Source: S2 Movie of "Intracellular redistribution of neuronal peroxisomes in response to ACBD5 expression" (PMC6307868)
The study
The authors use live confocal imaging of cultured mouse hippocampal neurons (from E18 embryos) to follow peroxisomes and mitochondria in the neurites, and test whether expressing ACBD5, a peroxisomal protein that can tether peroxisomes to the endoplasmic reticulum, affects how peroxisomes move and where they lie.

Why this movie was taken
It is part of the basic description of the two organelles in living neurons. It is an enlarged view of a DIV10 neuron expressing EGFP-SKL (peroxisomes, green) and mPlum-Mito (mitochondria, red). The caption mentions no ACBD5 plasmid, so this is probably a control cell, but that is not stated outright. Single panel; yellow is where green and red overlap. In this study, z-stacks of about 4-6 µm were taken every 4-5 s at 37°C. The printed clock (min:s) runs from 00:00 to 07:55 over 96 frames, about 5 s apart. Scale bar 5 µm.

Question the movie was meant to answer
How do individual peroxisomes and mitochondria behave over about 8 minutes, and how are they positioned relative to each other?

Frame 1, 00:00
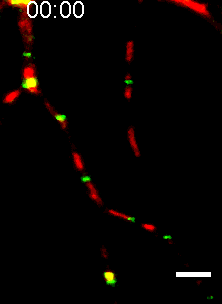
These neurites belong to a mouse hippocampal neuron after ten days in culture, when the cell must supply long, thin processes with organelles. EGFP carrying the SKL signal is imported into the peroxisome matrix, so it marks import-competent peroxisomes, which break down very-long-chain fatty acids, help make ether lipids and handle hydrogen peroxide. mPlum-Mito marks mitochondria, which supply ATP, buffer calcium and finish oxidizing the shortened fatty acids peroxisomes release. From other work, both organelles travel on microtubules by kinesin and dynein, pausing often, and ACBD5 can hold peroxisomes to the ER by binding VAPB. The ER is unlabelled here, so any such tether is invisible. The movie asks which organelles travel, which stay, and whether neighbours remain together.

At the start, the mitochondria are separate rods, many about 2–4 µm long, spaced along the neurites with gaps between them. Peroxisomes are sparser and compact, several sitting at mitochondrial ends or in the gap between two rods. At the branch point, a larger peroxisome signal, perhaps a cluster, overlaps mitochondria. In so narrow a neurite, and if this is a z-projection, overlap shows proximity but not membrane contact. One frame cannot separate anchored organelles from paused ones.

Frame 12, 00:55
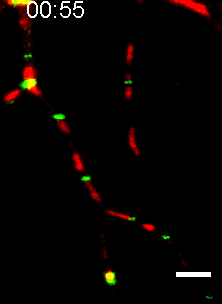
Most organelles here are held in place rather than travelling. Over 55 s most peroxisomes shift by only a fraction of a micrometre, though a faint one in the thick shaft above the branch point creeps about 1 µm away from it. Most mitochondrial rods also keep their places. Anchoring to microtubules, actin or ER could do this, but so could long pauses between motor-driven runs.

One overlapping pair slides past each other. Just beyond the branch point, a dim mitochondrion first spans a peroxisome. Its signal then withdraws from the near side, and it ends as a shorter rod on the far side, still abutting the peroxisome, which hardly moves. Its trailing end moves roughly 3 µm and its leading end about 1 µm; tilting in depth could contribute to the shortening. The mitochondrion can therefore slide along the peroxisome, but the two have not yet parted.

Farther out, where the neurite splits, mitochondria are more restless. A rod pushes a thin tip to the fork at 00:30–00:40, and by 00:40–00:45 a dim mitochondrial piece has run several micrometres into the lower neurite, up to the mitochondrion parked there. A microtubule motor probably carried it.

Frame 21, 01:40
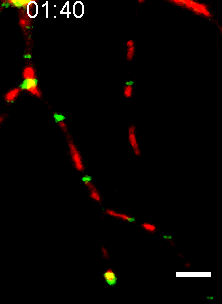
Mitochondria are rearranging between peroxisomes that stay where they are. Beyond the branch point, the mitochondrion that slid past its peroxisome gives up signal to the gap ahead. Weak signal appears in the gap from 01:25, and by 01:40 the next rod reaches roughly 2 µm back, leaving a thin, dim remnant near the peroxisome. The first mitochondrion has probably moved up to its neighbour, or the neighbour has stretched back; fusion is possible, but end-to-end overlap would look the same.

In the parallel neurite, the small mitochondrial piece on one side of a peroxisome slides past it and joins the rod on the other side, between 01:15 and 01:25. The rod's mitochondrial label rises by about 30% as the piece disappears, enough to account for it, so loss from the imaged depth is unlikely. Fusion or tight overlap would both fit. The peroxisome holds its position, so these peroxisomes are not simply being carried by mitochondria; separate anchoring is plausible.

The dim piece that ran into the lower neurite travels back toward the fork by about 01:15, a complete out-and-back trip. Such reversal suits a cargo pulled by opposing motors.

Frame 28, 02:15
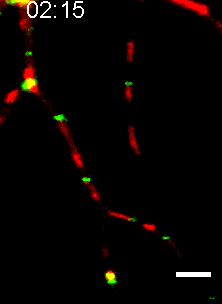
The mitochondria keep reshaping and moving while the peroxisomes hold their positions. Beyond the branch point, the gap between the dim remnant beside the peroxisome and the next rod fills by about 01:50, and a continuous, dim strand joins them through 02:15. This weakens the idea that the first mitochondrion simply moved up to its neighbour. More likely a thin tubule has stretched between them, or the two lie end to end. Fusion remains unproven: the far part stays brighter, which a thicker tubule or a separate matrix would both explain.

On the other side of that peroxisome, very faint mitochondrial signal reaches from the branch point at about 02:00–02:15, probably a thin extension.

In the outer side branch, a small, dim mitochondrion travels roughly 2.5 µm toward the branch point between 01:50 and 02:05, and about 1 µm more by 02:15, ending beside a nearly stationary peroxisome. Microtubule motors probably carried it. Such adjacency can thus arise by a mitochondrion arriving at a parked peroxisome.

In the parallel neurite, the rod beside its parked peroxisome begins to push out its opposite end from about 02:10.

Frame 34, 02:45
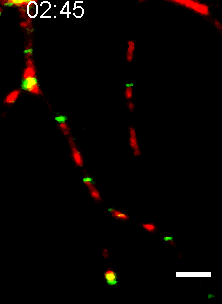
A peroxisome now makes the first clear run of this sequence, so the peroxisomes are not uniformly anchored. In the outer side branch, the one at the far end of a thin mitochondrion barely moves until about 02:30, then shifts about 1.5 µm toward the branch point, mostly between 02:35 and 02:40, and overlaps the mitochondrion. A short motor-driven run is likely. The mitochondrion shortens meanwhile, so its contraction could instead have drawn an attached peroxisome back. A second, weak peroxisome signal appears at the mitochondrion's near end by 02:35, while the first is still near the far end; it probably arrived or entered the imaged depth.

Farther out, some of the dim mitochondrion that reached a parked peroxisome slips past it by 02:25–02:35, while the peroxisome is displaced only briefly.

In the parallel neurite, the mitochondrion beside the parked peroxisome pinches, and from 02:35 a small fragment lies separate at its far end. The rod loses about a quarter of its label and the fragment holds nearly the same amount, so material has passed from one to the other. Fission fits best, though a tubule too thin to detect could still join them.

In the thick shaft, mitochondria at the branch point briefly stretch to the nearest peroxisome at 02:40–02:45.

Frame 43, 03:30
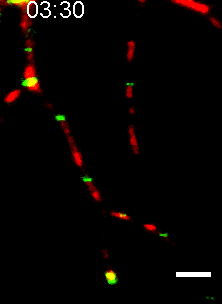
The neurites are back to slow remodelling: no peroxisome makes a clear run, while mitochondria continue to change shape. Beyond the branch point, the thin mitochondrial strand stays uneven from 02:45 to about 03:20, then becomes more uniform without ever breaking. A continuous thin tubule now looks more likely, though fusion with the rod remains unproven. Across the peroxisome, a faint mitochondrial swelling appears by 03:20, perhaps material entering from the branch point or a small mitochondrion.

In the thick shaft, mitochondria at the branch point stretch about 2 µm to the nearest peroxisome at 03:15–03:25, having drawn back from a first reach by 02:50. The peroxisome stays put. This repeated reaching and retracting suggests opposing pulls on an anchored mitochondrial mass.

In the parallel neurite, the fragment stays separate and drifts roughly 0.5–0.8 µm farther from its rod.

In the outer side branch, the farthest clear peroxisome creeps roughly 0.6 µm toward its neighbouring mitochondrion, which hardly moves; a dim strand of mitochondrial signal lies between them. The motion is far slower than typical motor runs, so a tethered or dragged peroxisome is plausible. The weak second peroxisome signal disappears early, leaving merging or loss from the imaged depth unresolved.

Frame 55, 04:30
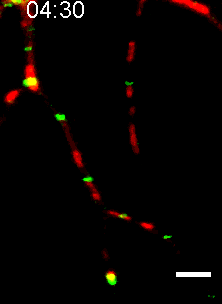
Neighbouring organelles continue to move independently. In the outer side branch, the farthest clear peroxisome steps about 0.6 µm away from its mitochondrion by 03:35–03:40, then parks. The mitochondrion holds its place until 04:30, when it jerks about 0.5 µm toward the branch point, and the peroxisome does not follow. This weakens the idea that the mitochondrion had been dragging an attached peroxisome. Small motor-driven steps with long pauses fit better, although a loose or broken tether is possible.

In the parallel neurite, the mitochondrial fragment moves back about 1 µm, nearly touching its rod by 03:40, then drifts away again without visibly rejoining. Such an excursion could mean a thin, undetected tubule still links them, or that motors pull it both ways. At one end of this neurite a separate mitochondrion enters at about 03:55, advances about 2 µm and stops.

In the thick shaft, mitochondria at the branch point repeatedly reach the nearest peroxisome and sometimes pass it, most strongly at 03:35–04:05, while it stays parked. Beyond the branch point, the faint swelling is gone by 03:40, leaving a wisp, while the strand to the next rod persists.

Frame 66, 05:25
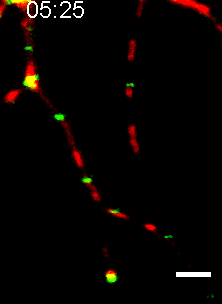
The mitochondria at the branch point send an extension outward, while one peroxisome makes a brief run. Only a faint wisp links the branch point to the nearest parked peroxisome at 04:40. Signal then advances from the branch-point end, filling most of the roughly 4 µm gap by about 05:05–05:20, and stays. A tubule is probably being pulled out, perhaps by kinesin or dynein, although matrix spreading into an existing thin tubule would look similar. Mitochondria that had reached into the thick shaft draw back by 05:25, so material may be sliding through the branch point.

In the outer side branch, the peroxisome overlapping the nearer mitochondrion stays near its middle until 05:10, then moves about 1.8 µm toward the branch point by 05:15. The mitochondrion barely moves, so the peroxisome was not rigidly attached; a motor-driven run fits best. The next mitochondrion has already sprung back from its 04:30 jerk.

In the parallel neurite, the mitochondrial fragment shuttles about 1 µm toward its rod and back, then disappears between 05:20 and 05:25. The mitochondrion on its far side gains a similar amount of label in that step, brightest at the end facing the fragment, while the rod gains none. The fragment has therefore probably joined that far mitochondrion, by fusion or close overlap.

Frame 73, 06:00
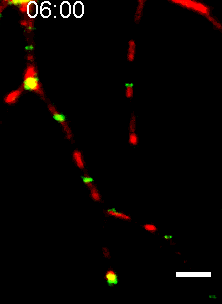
Mitochondrial material beyond the branch point is redistributing around a peroxisome that stays parked. The dim strand joining this peroxisome's neighbourhood to the next rod has lasted since about 01:50; it thins at the rod end from 05:45, leaving a gap of roughly 1.5 µm by 06:00. Signal builds up on the branch-point side from 05:40, so a dim mitochondrion again seems to straddle the peroxisome, as it did at the start. The strand has probably let go of the rod and slid back, perhaps by reversed motor pulling, although fission or material from the branch-point extension could contribute. The separation weakens my view that strand and rod were one continuous tubule.

In the parallel neurite, the mitochondrion that probably took in the fragment jumps about 1 µm toward the parked peroxisome between 05:50 and 06:00, with a thin leading end and a swollen rear. That suggests pulling at the front. No fragment reappears.

In the outer side branch, the recently mobile peroxisome steps about 1 µm to the mitochondrion's near end by 05:40, then drifts partly back. In the thick shaft, the nearest peroxisome wanders up to about 0.7 µm while the mitochondria below it stay retracted.

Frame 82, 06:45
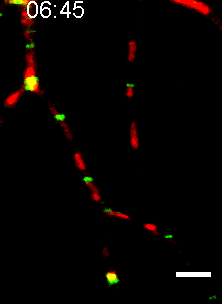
Mitochondria retract, depart and re-extend while the peroxisomes make only small movements. In the parallel neurite, the mitochondrion that jumped toward the parked peroxisome moves on until 06:05, then draws in its thin leading end by more than 1 µm, and its rear shifts about 1 µm outward, leaving a more even rod. The forward pull has probably been released or overcome by an opposing motor or anchor. At the opposite end of that neurite, a mitochondrion present since about 03:55 retreats from 06:35 and is gone by 06:45. Its leading end withdraws along the neurite, so it probably travelled out of view.

Beyond the branch point, the gap between the strand and the next rod stays open except at 06:35, when signal briefly bridges it. A tubule near the detection limit, or two ends touching for a moment, would fit.

The extension from the branch point toward the peroxisome on that side fades after 06:05. Over the same period mitochondria in the thick shaft reach toward the nearest peroxisome there, almost touching it by 06:25–06:40. Mitochondrial material may be sliding back through the branch point. The shaft peroxisome drifts about 0.5 µm toward the branch point by 06:25, then about 0.8 µm away by 06:45, staying free of sustained runs.

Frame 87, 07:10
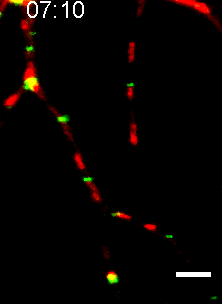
Neighbouring organelles now move together for once. In the outer side branch, the peroxisome at the mitochondrion's near end moves about 1.4 µm away from the branch point between 06:45 and 06:50, and the whole mitochondrion slides about 1 µm with it. A shared motor pull or temporary attachment is plausible, unlike their independent movements earlier. The mitochondrion's far end stretches to the next rod by 06:55, then withdraws by 07:00, leaving it shorter. Transient fusion is possible, but this label cannot show matrix mixing.

Mitochondria in the thick shaft draw back toward the branch point by 07:00, leaving their nearest peroxisome behind. At almost the same time thin mitochondrial signal fills the gap from the branch point to the peroxisome on the opposite side, by 07:00–07:05. Material may be sliding through the branch point, although separate mitochondria changing shape on each side would look the same. The peroxisome ahead of the refilled gap moves outward only about 0.5 µm, just before, at 06:50–07:00.

In the parallel neurite, a mitochondrion enters from the end where one vanished, clearly by 07:00–07:05. It may be the same one returning, supporting travel rather than loss of focus.

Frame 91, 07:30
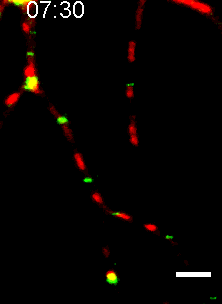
Mitochondria keep travelling and reshaping past peroxisomes that mostly stay parked. In the parallel neurite, the mitochondrion that entered advances about 2 µm further by 07:25. This supports motor-driven travel, although it may not be the same one that left. Across the parked peroxisome, the other mitochondrion is pulled toward it a second time: it throws out a thin tip of about 1.5 µm at 07:15–07:20 while its rear follows. The peroxisome between them does not move.

Just before the outer side branch, a mitochondrion that had been touching a peroxisome pulls away between 07:20 and 07:25, opening a gap of roughly 1.5–2 µm. By 07:25–07:30 a faint strand reaches from its other end toward the side-branch mitochondrion. Its mass has probably been drawn forward, and the peroxisome was not firmly attached.

In the thick shaft, the nearest peroxisome shifts about 0.8 µm toward the branch point, mainly by 07:15, while the mitochondria there are still compact; by 07:25–07:30 they have stretched out to it again. The organelles thus come back together from both sides.

The extension on the opposite side of the branch point is continuous at 07:15–07:20, then breaks into a gap by 07:30, as the shaft mitochondria extend. That alternation again suggests material sliding through the branch point.

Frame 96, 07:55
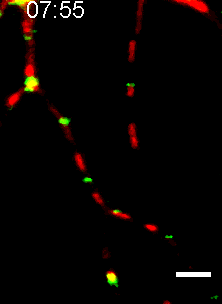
A parked peroxisome now makes one of the clearest runs of the movie. In the thick shaft, the peroxisome nearest the branch point stays put until 07:40, then moves about 2 µm away from it by 07:50, probably toward the cell body, and nearly stops beside another peroxisome. A speed of about 0.2 µm/s over 10 s in one direction fits a microtubule motor better than diffusion. Dendritic microtubules run in both orientations (PMC5746200) and the identity of this neurite is unknown, so kinesin or dynein could be responsible. Dim mitochondrial signal also lengthens behind it, so a loose link is possible, but the swollen mitochondrion at the branch point stays.

In the parallel neurite, the incoming mitochondrion creeps about 0.7 µm further. The mitochondrion across the parked peroxisome withdraws its thin leading end by 07:35; the peroxisome stays still.

Over eight minutes, most peroxisomes hold position and occasionally run, while mitochondria stretch, retract, travel and exchange pieces with their neighbours. Their proximity is often long-lived, but several pairs separate, arguing against a universal rigid tether. ER anchoring remains untested because the ER is unlabelled.

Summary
In this DIV10 hippocampal neuron, peroxisomes and mitochondria share narrow neurites but follow different schedules. Most peroxisomes hold position, shifting by less than about 1 µm, and a few make short, abrupt runs that fit microtubule motors: about 1.5 µm in the outer side branch at 02:30–02:40, about 1.8 µm there at 05:10–05:15, about 1.4 µm there at 06:45–06:50, and about 2 µm along the thick shaft, away from the branch point, at 07:40–07:50. Mitochondria remodel more often. Beyond the branch point, one slides past a parked peroxisome by 00:55, a dim strand joins the next rod from about 01:50 to 05:45, and mitochondrial signal straddles the same peroxisome again from 05:45. In the parallel neurite, a small piece slips past a peroxisome into a rod by 01:25, the rod sheds a fragment by 02:35, and the fragment disappears at 05:25 as the next mitochondrion gains similar label. Another mitochondrion enters that neurite at 03:55, leaves by 06:45, and one enters again by 07:00. Motors and reversible anchors probably create this pattern of long pauses and brief movements. The movie shows neither ER, cytoskeleton nor motors, so the anchor remains unidentified.

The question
The movie answers partly. Individual behaviour is clear: peroxisomes mostly pause and occasionally run, while mitochondria stretch, retract, travel and pass material along. Peroxisomes often lie at mitochondrial ends, in gaps or overlapping mitochondria (00:00, 02:15, 04:30). Many neighbours stay together for minutes, but proximity is not permanent: a mitochondrial piece slides past a parked peroxisome at 01:15–01:25, another mitochondrion withdraws from one at 07:20–07:25, and a peroxisome moves along a nearly still mitochondrion at 05:10–05:15. Joint movement at 06:45–06:50 leaves temporary attachment possible. Membrane contact cannot be judged at this resolution, and this single region, without an ACBD5 comparison, cannot test ACBD5's effect. In fibroblasts, losing ACBD5 increases peroxisome movement (PMC5294785), so an ER tether is a reasonable candidate for the parking seen here.

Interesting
1. Peroxisomes can stay parked while mitochondria come and go, notably beyond the branch point, although that peroxisome shifts about 0.7 µm late on. A mitochondrion-independent anchor is likely (moderate confidence). Label the ER, deplete ACBD5 or VAPB, disrupt actin or microtubules separately, and measure escape from pauses.

2. Two larger peroxisome signals, at the branch point and in the lower neurite, overlap mitochondria throughout the movie. Persistence is clear, but much of the overlap is saturated in both labels and may look larger than it is; specialised metabolic hubs are speculative (low confidence). Clusters simply crowded into narrow spaces could look the same. Super-resolution imaging, a split-fluorophore contact reporter and comparison with randomised organelle positions would help.

3. Mitochondrial material passes between neighbours. In the parallel neurite, label lost by one mitochondrion appears in the next (01:25, 02:10–02:35, 05:25), which fits fission and fusion (moderate confidence; overlap without mixing is possible). At the branch point, late extensions into the thick shaft and toward the peroxisome on the other side tend to alternate (05:25–07:30), as if one mitochondrial mass slid back and forth (low to moderate confidence). Photoactivate matrix label in one rod, image the outer membrane, and perturb Drp1 or mitofusins.

